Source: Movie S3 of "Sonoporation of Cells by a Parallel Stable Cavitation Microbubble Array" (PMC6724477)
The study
The authors built a PDMS-on-glass microfluidic channel with rectangular cavities in its sidewalls. Each cavity holds an air microbubble about 40.8 µm in diameter. A piezoelectric transducer (107 kHz) drives the bubbles, and the authors test how this affects nearby cells and their membrane permeability.

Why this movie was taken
It is part of the description of how suspended cells behave around a bubble under ultrasound. Harvested human breast cancer cells (MDA-MB-231) in PBS were injected and the syringe pump was turned off, so there is no imposed flow. Single bright-field view; the cavity with its bubble is at the bottom centre. No fluorescent marker is visible: the blue, green, red and cyan dots and lines are drawn overlays following four individual cells. A text title is overlaid at the start. Scale bar 20 µm. No clock is printed; the frame interval, the moment of ultrasound onset and the acoustic pressure for this clip are not stated with certainty.

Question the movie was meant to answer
Do suspended cells move when the bubble is driven by ultrasound, and if so, along what paths and where do they end up?

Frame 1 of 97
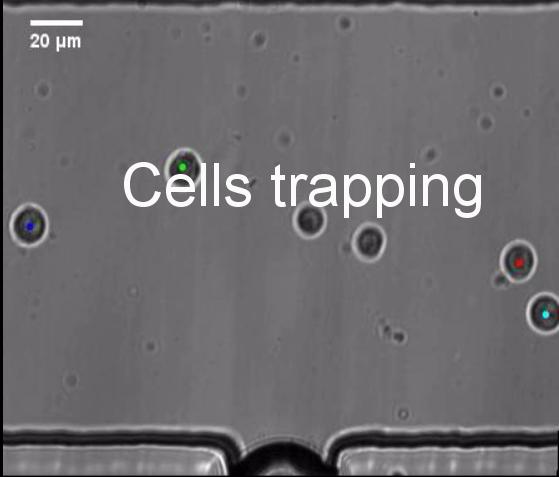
Six MDA-MB-231 breast cancer cells are suspended in PBS beside an air bubble held in a sidewall cavity, whose curved, dark-edged cap bulges into the channel. These cells normally spread and crawl on a substrate. Harvesting removes their adhesions, and cortical tension rounds them up, so each appears here as a near-sphere roughly 13-15 µm across, with a bright refractive rim and grainy interior. The smooth, unbroken outlines show no obvious blebbing or swelling, although bright field alone cannot report membrane integrity or viability.

Suspended like this, the cells have nothing to crawl on and, with the pump off, no imposed flow to carry them, so any fast directed travel must come from outside forces. In a similar sidewall-bubble device, microstreaming from the oscillating interface drove cells toward the bubbles and a secondary radiation force, attractive for cells denser than the medium, held them there [PMC10899490]. The same local shear can open membrane pores once a cell is close.

The movie asks whether the cells are drawn in and held. For now they are scattered about 85-130 µm from the cap, none touching it, and the four tracked cells have no visible paths yet. The bubble is probably at rest: its cap outline is crisp, with fine fringes, where vibration at ultrasound frequency would smear it within one exposure.

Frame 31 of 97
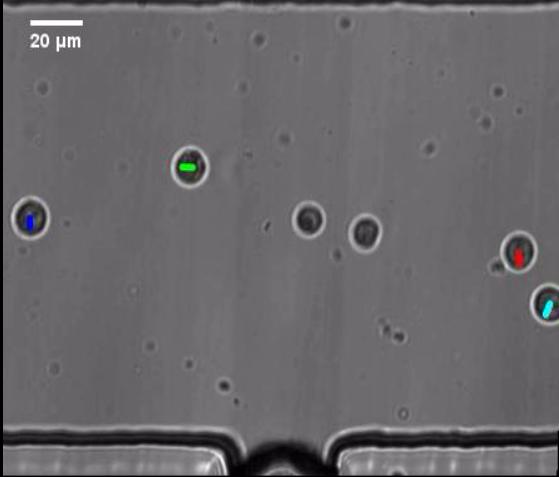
The bubble is now probably being driven by ultrasound. Its cap outline has lost its fringes and blurred from about 1.6 to 2.6 µm wide while the cavity walls stay just as sharp, as expected if the interface vibrates many times within one exposure. With it, the PBS has begun to circulate and carries the suspended cells. The opening image is held unchanged until now, so this looks like one step of real motion rather than a slow drift.

So far nothing pulls the cells straight into the bubble. The three tracked cells far to either side have risen about 3-4 µm away from the bubble's wall, while the tracked cell high on one flank has moved about 3 µm inward, toward the line above the cap. A radiation force directed at the bubble should have drawn them all closer, so drag from vortices beside the bubble fits better: away from the wall on the flanks, then inward farther out. A debris fragment near the midline has shifted toward the bubble, hinting at a return limb. A residual drift would tend to carry everything one way.

The untracked cell nearest the midline has barely moved, perhaps because it sits in slower fluid near a channel surface. All the cells stay round and smooth, showing no visible deformation.

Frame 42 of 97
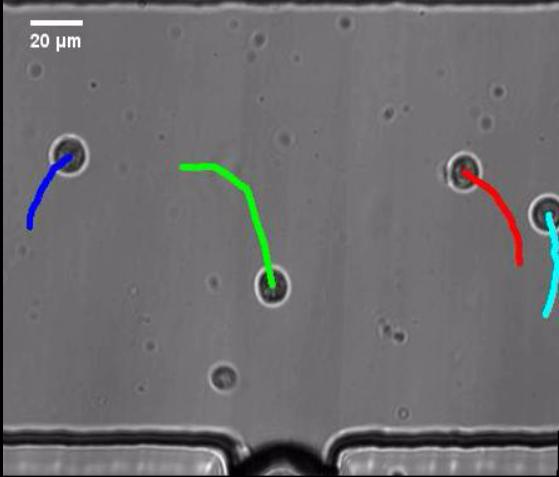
The MDA-MB-231 cells are now clearly being carried in a circulating flow, most likely microstreaming from the oscillating bubble, which runs down the midline to the cap and back up the flanks. The high-flank tracked cell turns toward the bubble and accelerates, covering about 5 µm early on but about 27 µm in a similar final stretch, as expected where flow converges and strengthens. The other three travel 29-38 µm, rising and curving inward; all three end 8-20 µm farther from the bubble, so drag outweighs radiation attraction at that range.

Both untracked midline cells descend first. The one that lagged speeds up from almost nothing to more than 25 µm per frame, so it was not firmly stuck; slow fluid near a channel surface fits its late start. It sweeps past the cap and circles in a tight vortex off the left shoulder, alternately crisp and faint, as expected if it moves through focus. The second waits at the cap for two frames, leaves to the left, and is then lost from open fluid just as a bright, partly hidden object appears in the left cavity corner. That object is probably this cell, the first to be captured, although debris is possible. Such passes bring membranes into high shear, but poration cannot be seen here.

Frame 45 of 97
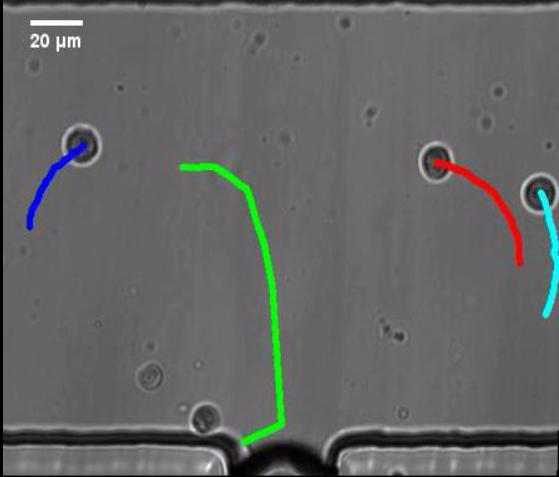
Accelerating streaming has delivered the first tracked MDA-MB-231 cell down the midline to the oscillating bubble, but the cell is probably not yet held there. It covers about 55 µm in one frame interval, roughly three times its previous step, then appears at the cap with its outline still round. Its drawn path turns sharply toward the left cavity corner and stops, as expected if fluid reaching the interface is diverted sideways. Radiation attraction may add to the pull at such close range.

The nearest clear cell, however, sits about 12 µm beyond that endpoint, on the left shoulder, and then slides about 6 µm farther along the wall. Its outline, about 13 µm across against 12 µm for the untracked cells, suggests that it is the tracked one. The corner still holds the partly hidden object that settled there earlier, and a fainter, smaller cell circulates nearby.

Cells there appear crisp or faint, which fits a three-dimensional orbit through focus better than lost cytoplasm, although bright field cannot exclude permeabilization. The three distant cells advance only about 6-11 µm over the whole interval, curving inward and still feeding toward the midline, which shows how steeply the driving flow weakens with distance.

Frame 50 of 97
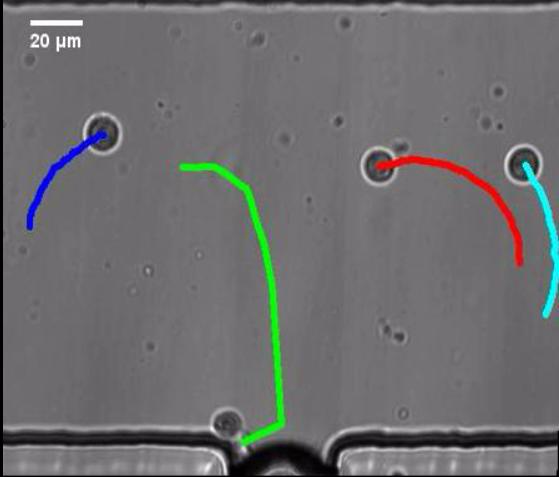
The left-hand vortex lifts two MDA-MB-231 cells off the wall, and then one of them is held at the bubble's left shoulder, where it probably spins in place. The two first appear together about 27 and 38 µm above the wall; one frame later only one is clear, and it shifts by about 1 µm over four frames. A fast orbit sampled at the same phase is unlikely, because the circling cells changed place in every earlier frame. Meanwhile its granular interior keeps rearranging from frame to frame, much more than in free cells, which fits tumbling in the local shear. Recirculating flow, radiation attraction, or contact with the object already wedged in the corner could hold it. The other cell may be out of focus, tucked behind the first, or lost against the bubble's dark edge; rupture cannot be excluded, though nothing shows it.

The same circulation keeps feeding distant cells toward the midline. The nearer right-hand tracked cell moves inward about 22 µm at a fairly steady pace, and its path now crests and dips toward the bubble. A faint debris fragment trails it on a similar course, supporting shared drag. The outermost right cell covers about 13 µm and the far-left one about 9 µm, still climbing in slower flow. All three stay round.

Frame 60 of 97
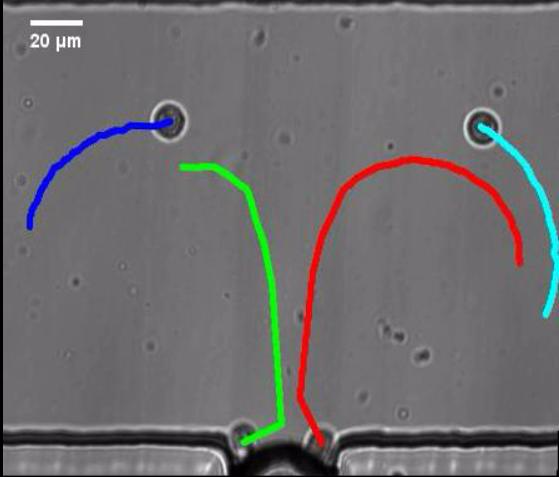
The bubble's streaming delivers a second tracked MDA-MB-231 cell, this time from the right-hand vortex, and it is probably captured on arrival. Converging streamlines carry the nearer right cell over its crest and down the midline, speeding it from about 5 to 17 µm per frame and then to about 49 µm in one frame interval. It then veers to the right bubble-cavity corner and stays there, looking less round, although the bubble's dark edge hides too much to prove deformation. Debris descending the same midline path suggests flow drag dominates the approach; close-range radiation attraction probably helps hold the cells.

On the left, the shoulder cell slips about 8 µm into the corner, against the object already lodged there, and barely moves afterward, which favours trapping. Which cell it is remains uncertain. Sustained contact could strain and permeabilize membranes, but nothing here reports uptake. The far cells stay round and advance about 21-26 µm, still queued for the midline.

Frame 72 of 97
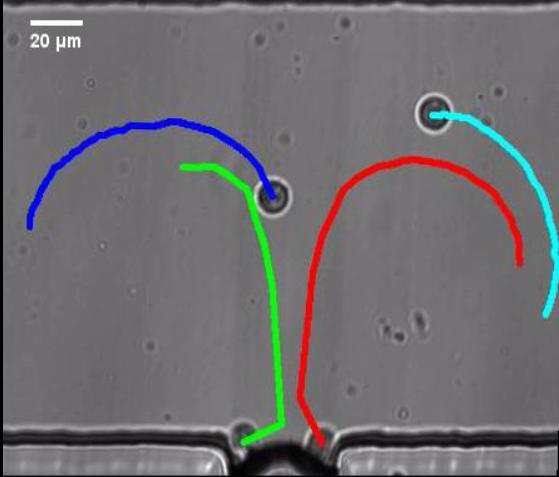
The oscillating bubble's streaming is now turning a third tracked MDA-MB-231 cell toward the cap, while the two cells already delivered stay held at the cavity corners. The far-left cell rounds its crest and descends toward the midline, its speed nearly doubling from about 3.5 to 6.5 µm per frame, as expected where flow converges. Its path nests outside the first captured cell's path, which fits nested streamlines of one vortex better than a pull aimed straight at the bubble. It is still roughly 95 µm from the cap, so radiation attraction probably contributes little yet.

The far-right cell follows more slowly, moving about 19 µm inward as its path levels off. Both travelling cells stay round, showing no visible strain.

The corner cells barely move while nearby flow keeps running, strengthening the case for stable trapping. Prolonged shear there could favour membrane poration, but no visible blebbing or uptake signal confirms it.

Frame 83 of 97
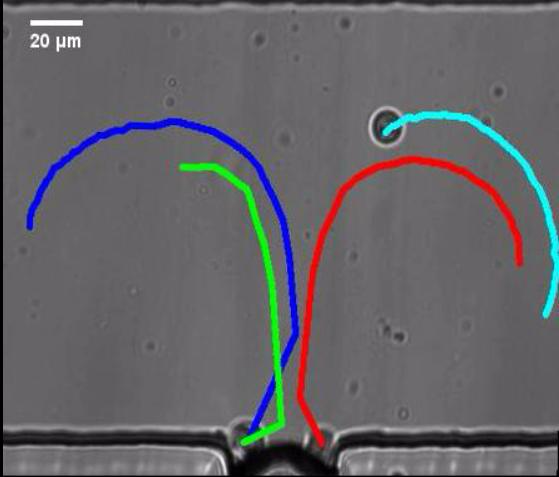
The bubble's converging streaming has delivered a third tracked MDA-MB-231 cell to the left corner, where it joins the cells already held. The cell accelerates steeply, from about 10-15 µm per frame on entering the midline jet to roughly 30 and then 42 µm per frame before stopping beside the bubble. This left-flank cell settles left, just as the right-flank cell settled right, supporting two counter-rotating vortices that each feed their own corner. The split is not a strict line above the cap, though: on its way down the cell lies about 5 µm to the right of the bubble's axis, so the jet probably leans or is disturbed by the captured cells. Its final path crosses the first captured cell's, perhaps partly because sparse sampling joins distant positions with straight lines.

The left corner now shows overlapping outlines within less than a cell diameter, so cells are probably stacked in depth or pressed together. The captured cells barely move afterward, suggesting close-range radiation attraction helps hold them against recirculating flow; adhesion is possible too.

The last free tracked cell, still round, has crested and moves about 19 µm inward, beginning to dip toward the bubble. It is still in slow outer flow, near 2 µm per frame.

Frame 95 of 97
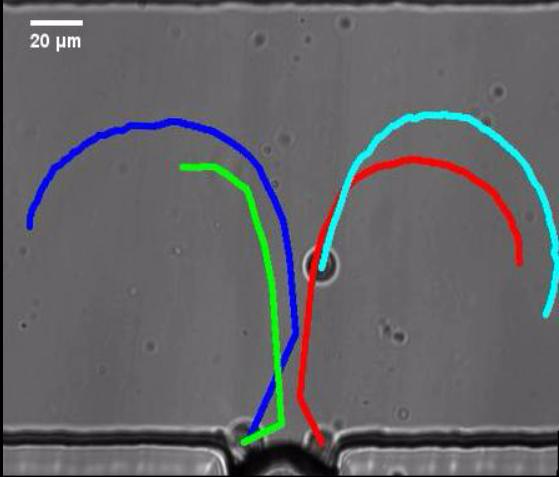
The bubble's streaming has now pulled the last free tracked MDA-MB-231 cell off its slow outer arc into the jet running down the midline. Its speed climbs from about 2 to 15 µm per frame, and it covers about 60 µm while turning from inward to almost straight down. The third captured cell moved at about that speed on entering the jet, so four cells with different starting points now share the same acceleration. This one is still about 70 µm from the cap and not yet captured. The right-hand vortex will probably carry it to the right corner.

Its path, once outside the earlier right-hand cell's, converges on that path and crosses it by about 3 µm. Cells therefore do not follow perfectly nested, steady streamlines; different depths or flow disturbed by the captured cells could explain it.

The travelling cell stays round, showing no visible strain. The corner cells barely move, so trapping persists as the flow continues, though poration remains untested here.

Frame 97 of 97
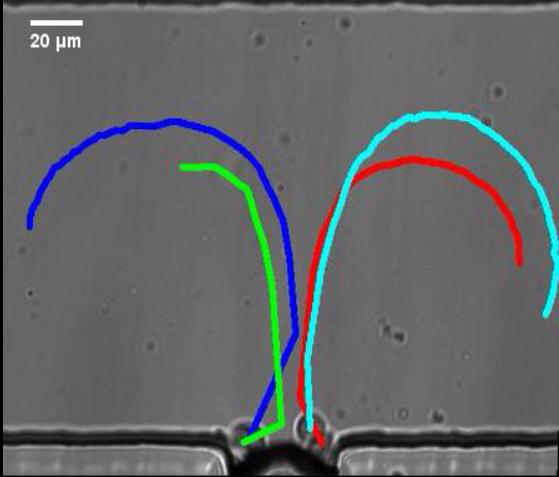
The streaming jet has carried the fourth tracked MDA-MB-231 cell to the bubble's right shoulder, the side expected from its vortex. It speeds from about 15 to roughly 36 µm per frame, then covers only about 28 µm in the last interval. Contact partway through that interval, or flow slowing and turning sideways at the cap, could explain the shorter step. The cell ends about 7 µm from the second captured cell's endpoint, less than a cell diameter, so the two probably press together or overlap in depth. It still looks round, and the movie ends before showing whether it stays.

Overall, all four tracked cells reach the bubble along curved paths: two settle left and two arrive right, matching the flank each started on. Streaming best explains the long-range transport; radiation attraction probably helps hold cells at close range. Captured cells sit where shear could open membrane pores, but without an uptake marker this movie shows delivery and trapping, not poration.

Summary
Harvested MDA-MB-231 cells are rounded and have no substrate to crawl on, so the surrounding fluid moves them. In the opening image, held for frames 1-30, the bubble's cap is crisp; from frame 31 it is blurred while the cavity walls stay sharp, so ultrasound probably starts between those two images. Motion starts with it. The driven bubble probably sets up two counter-rotating streaming vortices: fluid rises along the flanks, curves inward and returns down the midline to the bubble. The first few micrometres of travel (frame 31) look like one step, and by frame 42 the cells follow clear arcs.

The tracked cells reach the bubble one after another: cap by frame 43, then left; right by 58; left by 76; right at 97. Each speeds up from a few micrometres per frame in the outer flow to tens near the cap. The two untracked cells arrive earlier. One is probably lodged in the left corner from frame 42; the other circles beside it and cannot be followed to a certain end. Cells on the left orbit or sit at the shoulder until frame 52 before one settles into the corner. Corner cells then barely move while others travel. Close-range radiation attraction probably helps, as proposed for a similar device [PMC10899490]. No clock is shown, so times are frame numbers.

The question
The cells do move, and their routes are clear. All four tracked cells travel along curved paths, away from the wall on the flanks for three of them, then inward and down the midline (frames 31-97). They end beside the bubble, two on each side, matching their starting flank. Captured cells stay near the corners to the end; the movie stops as the fourth arrives, so its retention is untested. Identities in the crowded left corner are uncertain.

On cause, the cap's blurring as motion begins, the looping paths shared with debris, and the steep acceleration near the bubble strongly favour streaming from the driven bubble. No off period is shown, so reversibility is untested, and the acoustic pressure is unknown.

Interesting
A cell held at the left shoulder keeps its place while its grainy interior rearranges between frames (47-52), far more than in free cells. It probably spins in place; another movie of this study is titled as showing cell rotation at a bubble shoulder. Confidence is moderate. Rotation would spread shear around the membrane instead of loading one spot. Faster imaging with a surface marker, alongside a pore dye, would test it.

The circulation here runs toward the bubble on the midline, yet tracers in the study's microstreaming movie, as it plays, run away from the bubble there and turn back along the flanks. I am confident of both directions, but not of the reason; drive settings or bubble shape may differ. Imaging tracers and cells together across pressures would show which sense delivers cells.

Arrival is staggered, from about frame 42 to 97, and cells crowd the corners, so doses in one treatment are probably unequal. In another movie of this study, labelled 64.1 kPa, a cell position at the bubble shoulder becomes fluorescent from about 3 s, probably by dye uptake, so residence time could matter. Confidence in the timing is high, in its consequence low. Plotting uptake and survival against each cell's residence time and neighbours would test it.

